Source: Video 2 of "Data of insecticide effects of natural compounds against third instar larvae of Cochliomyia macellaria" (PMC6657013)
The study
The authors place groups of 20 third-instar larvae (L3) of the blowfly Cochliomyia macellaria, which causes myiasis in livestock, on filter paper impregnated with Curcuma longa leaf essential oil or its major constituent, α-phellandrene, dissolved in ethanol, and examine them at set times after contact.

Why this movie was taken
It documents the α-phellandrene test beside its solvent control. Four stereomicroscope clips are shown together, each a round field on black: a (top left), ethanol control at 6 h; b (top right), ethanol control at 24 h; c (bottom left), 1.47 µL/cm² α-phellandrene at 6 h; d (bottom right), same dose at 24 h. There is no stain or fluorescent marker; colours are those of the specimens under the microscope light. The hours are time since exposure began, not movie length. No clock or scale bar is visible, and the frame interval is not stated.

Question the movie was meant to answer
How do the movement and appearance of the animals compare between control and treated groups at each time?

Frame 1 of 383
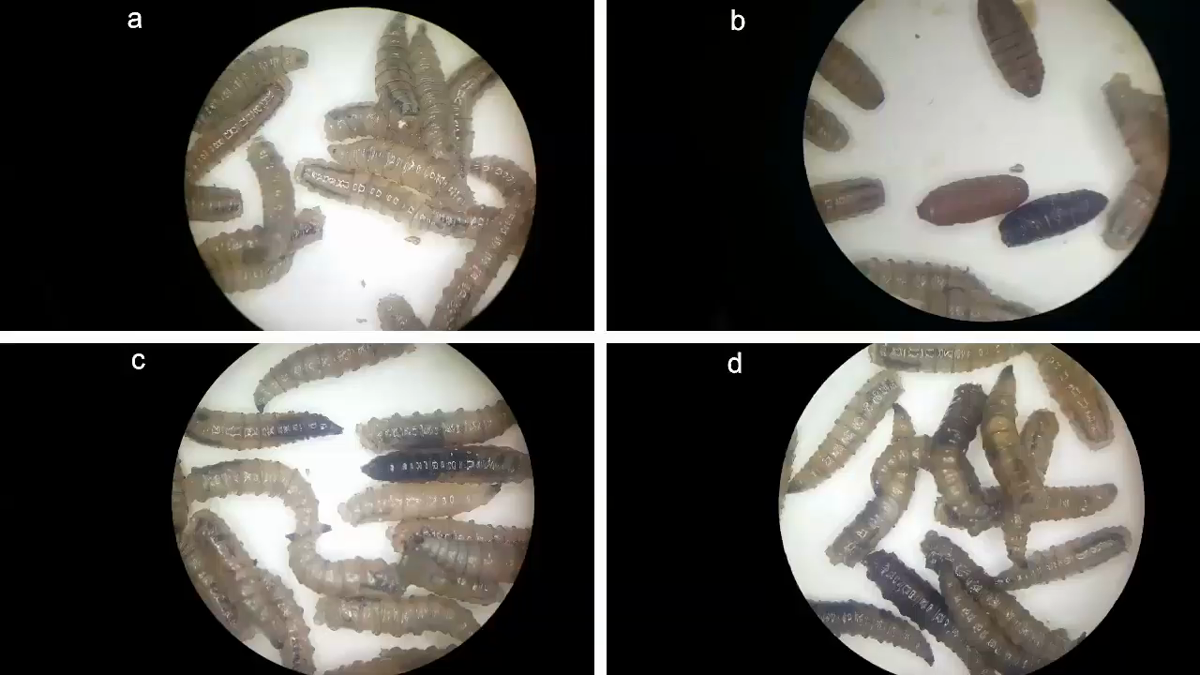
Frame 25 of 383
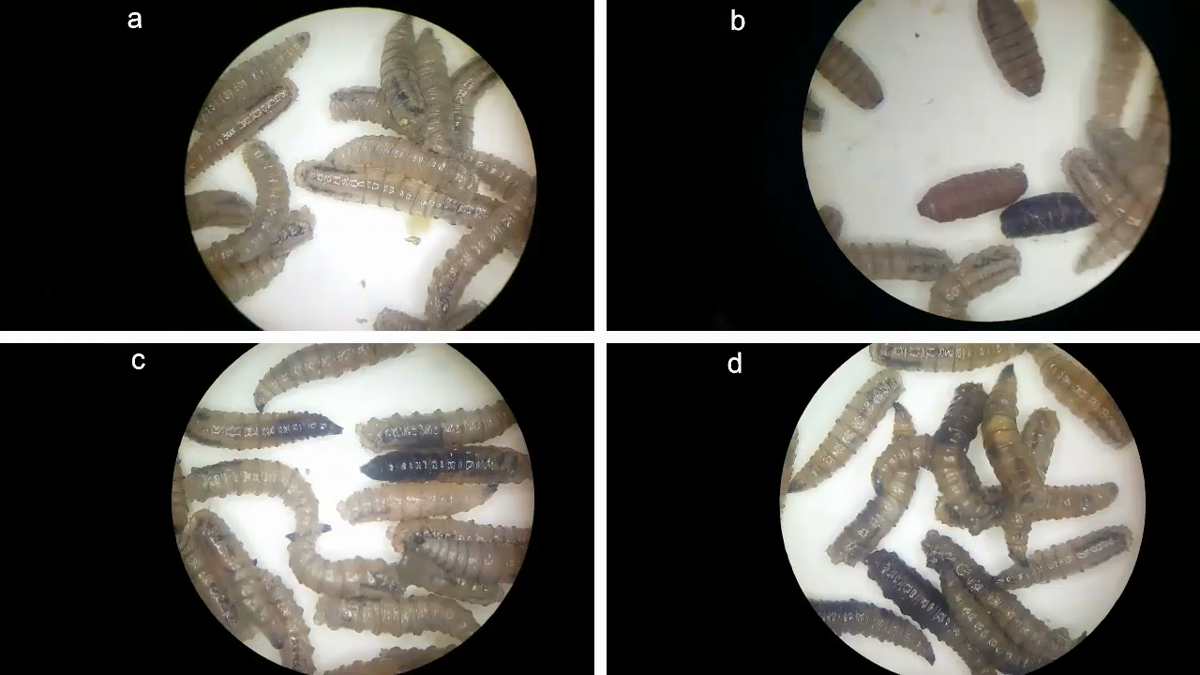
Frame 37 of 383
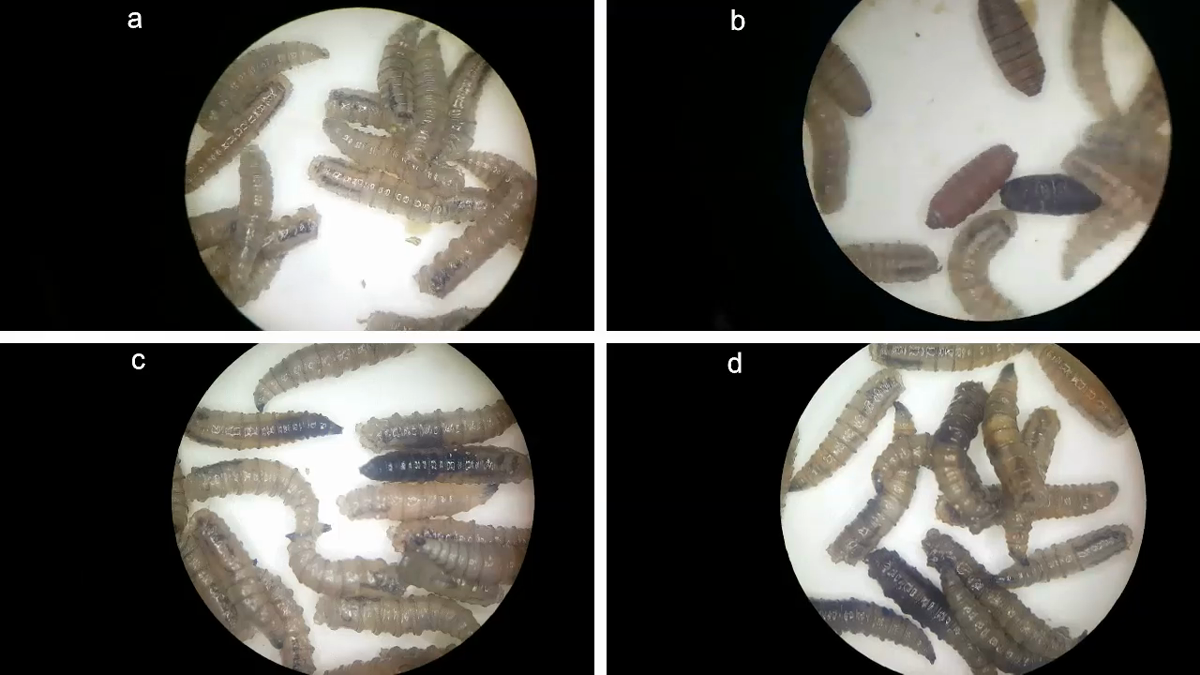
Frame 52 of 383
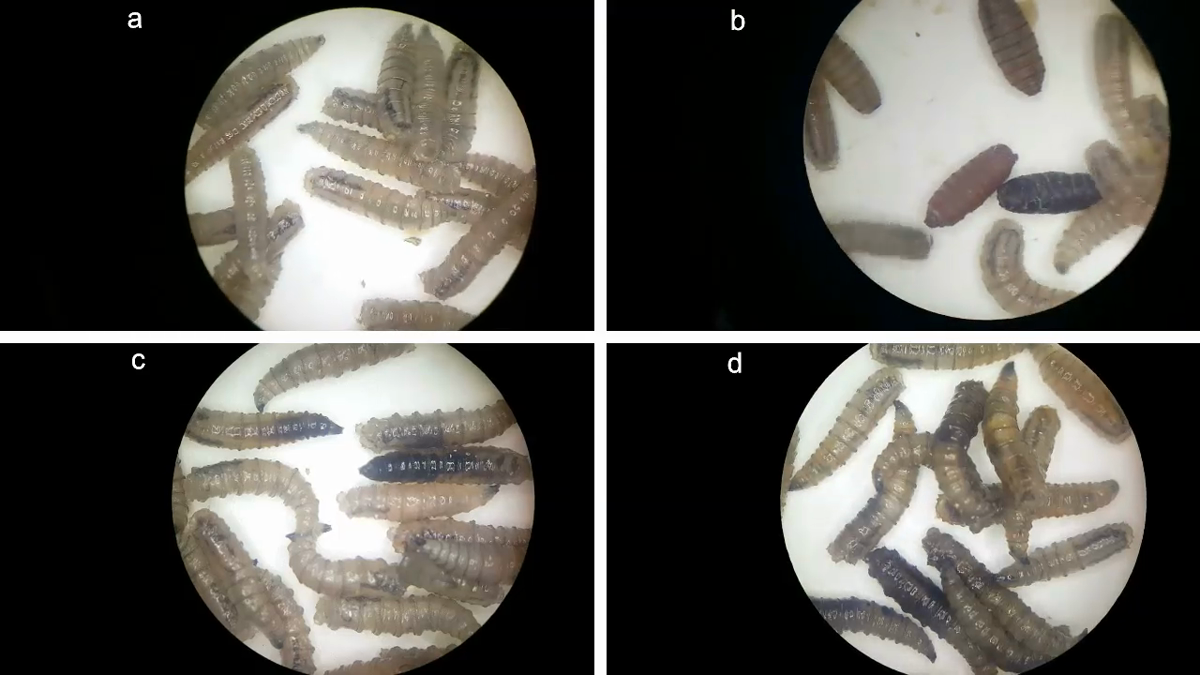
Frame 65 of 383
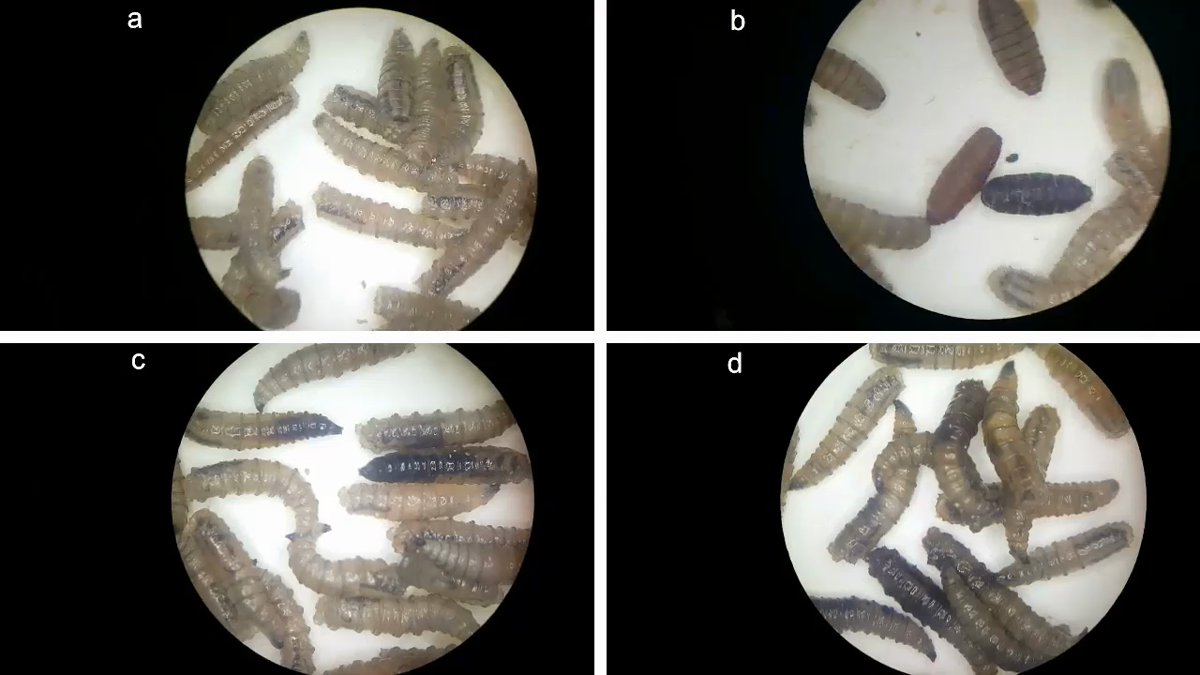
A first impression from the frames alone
A treated larva rolls and bends repeatedly without crawling, which could be a preserved irritant-escape programme as well as partial paralysis. Seen: highlights shift across the flank, the paired dark lines (probable tracheal trunks) appear and disappear, and the body alternates between straight and bent, with no net travel. Examples are frames 1-22, 164-186, 249-275 and 306-350. Its neighbours hold their posture apart from one it touches. Known: in Drosophila larvae, noxious stimuli trigger body bending and lateral rolling through circuits partly distinct from forward crawling. Inference: the terpene may be driving or sparing an escape-like roll while peristalsis fails. The notes read the motion mainly as residual contraction. The head is out of view, and untreated larvae also roll sometimes, so this is not established.

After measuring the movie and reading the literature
Treated maggot makes crawling waves in place
The one larva that clearly keeps moving in this clip, after a day on the plant compound, is not seen to do an escape roll: it makes 20 regular crawling-type waves that start at the tail, ends up almost where it began, and slowly tilts and swings its tail, and an untreated larva does something similar.

The larva is real and lively, but it is one animal and its head is never in view. In the 24 h α-phellandrene clip one tan larva at the upper-right edge moves throughout, while its neighbours hold still apart from the one it nudges. We see its blunt tail with two dark tracheal trunks. It swings between straight and bent, its tail angle ranging over about 70 degrees, and the tail ends within about 17 pixels of where it began.

The first reader took this for repeated rolling and bending without crawling, possibly a preserved escape programme. Measuring movement along the body gave a different picture. The larva goes through 20 cycles at 18.7 ± 1.5 frames, beyond any of 5000 shuffles. The forward stroke begins later nearer the head than at the tail in 17 of 20 cycles and ends later in 19 of 20, with none reversed; then the visible body slides back. I repeated this without drift correction and on a fixed axis: 19 of 20 for both start and end, with one reversed end. The body also compresses rhythmically, the more forward stretch later. That order is how fly larvae crawl forward. Stage drift lacks the rhythm, and a dark motionless larva is flat. Attempted crawling is one of the first reader's own refuting conditions.

Rolling is only partly there. The trunks show slow tilting, but no full turn in 383 frames. Drosophila escape rolling is scored as a C-bend with 360-degree rotation.

Some measurements cut against a strong claim. Summed flow disagrees between body regions, so net travel rests on the tail tip alone. The compression rhythm is modest, and the neighbour patch carries a trace of the same period. Most important, an ethanol larva shows tail-first strokes with little advance, later toward the head at their start in 7 of 7 cycles, so nothing here can be tied to the compound. Both videos share that control clip. The two edge movers in the turmeric-oil movie lack the steady rhythm.

The paper has no figures and says only that movement is markedly reduced. The nearest published case is Drosophila larvae on slippery surfaces, whose tails slide back after a normal contraction; floating larvae also make waves without advancing. Why this larva fails to advance is untested: poor grip, an obstacle, weakness or an anchored head all fit. Filming whole larvae at a known frame rate on clean rough paper would help separate them. The escape reading is not supported, and what remains is a modest, mostly familiar observation in one animal.

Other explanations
1. Preserved nociceptive escape roll (first reader). For: about 4 sharp bends and some axial tilt. Against: 0 full rotations in 383 frames; 20 axial cycles with tail-to-head order; trunks move slowly and do not cycle; the reading needs peristalsis to fail. The decisive test (whole larva in view, nociceptor block) cannot be run here. About 5%.
2. Residual uncoordinated contraction or paralysis. For: little travel; the other animals in the panel are mostly still; compression rhythm is modest (9-14% of power). Against: interval CV about 8% and consistent wave order. About 7% as the whole account; added weakness is quite possible.
3. Pushed by a hidden neighbour or by stage motion. For: a weak 19-frame component in the neighbour patch. Against: the drift trace lacks the rhythm and the wave survives without drift correction; the static larva is flat. A hidden mover past the edge cannot be excluded. About 3%.
4. Head anchored, feeding-like or tugging. For: head out of view, motion in place. Nothing decisive against. A version of the best explanation, not excluded.

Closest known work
Nearest: PMC9958210 (opened): Drosophila larvae in a lubricated low-friction tube contract normally, then the tail slides back ('tail looseness'). Same: forward stroke then backslide. Differs: species, no toxicant, tail and substrate controlled.
PMC9199175 (opened): larvae floating on sugar solution make peristaltic waves and cannot move forward. Same: waves without travel. Differs: fewer waves than on agarose, floating.
PMC5869015 (opened): nocifensive behaviour is a C-bend plus 360 deg rolling, then fast crawling. This larva does not meet that roll criterion.
PMC4684293 (opened): Wiggle Index, insecticides lower total larval motility; the passages read do not separate waves from rolls.
PMC6251368 and PMC6612029 (opened): sister data articles in Lucilia cuprina, reduced motility only.
PMC13615696 and PMC3156121 (abstracts only): forward movement is by tail-to-head waves, distinct from rolling.
Left as new: only the description of such waves in one blowfly larva after 24 h on α-phellandrene.

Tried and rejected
The first flow pass (ILK) gave spikes and a false cumulative jump near frame 213; redone with TV-L1 and again without drift correction. Net travel from summed flow: rejected, bins disagree by up to about 120 px. Specular highlights as a roll marker: rejected, trunks used instead. Wave rate treated versus control: not claimed, as the clips may have different true frame rates. The right-hand control larva in panel a gave irregular events at 9-44 frames, probably from overlap, and is not relied on; the upper-left control larva gave slanted waves at 13-34 frames but with poor phase coherence (0.35-0.87 beyond bin 1), so it is only supportive. The flow run on 'ctrl a right' in a check returned no output. The main panel c mover barely moves (rms 0.07-0.14 px/frame) and shows no rhythm.

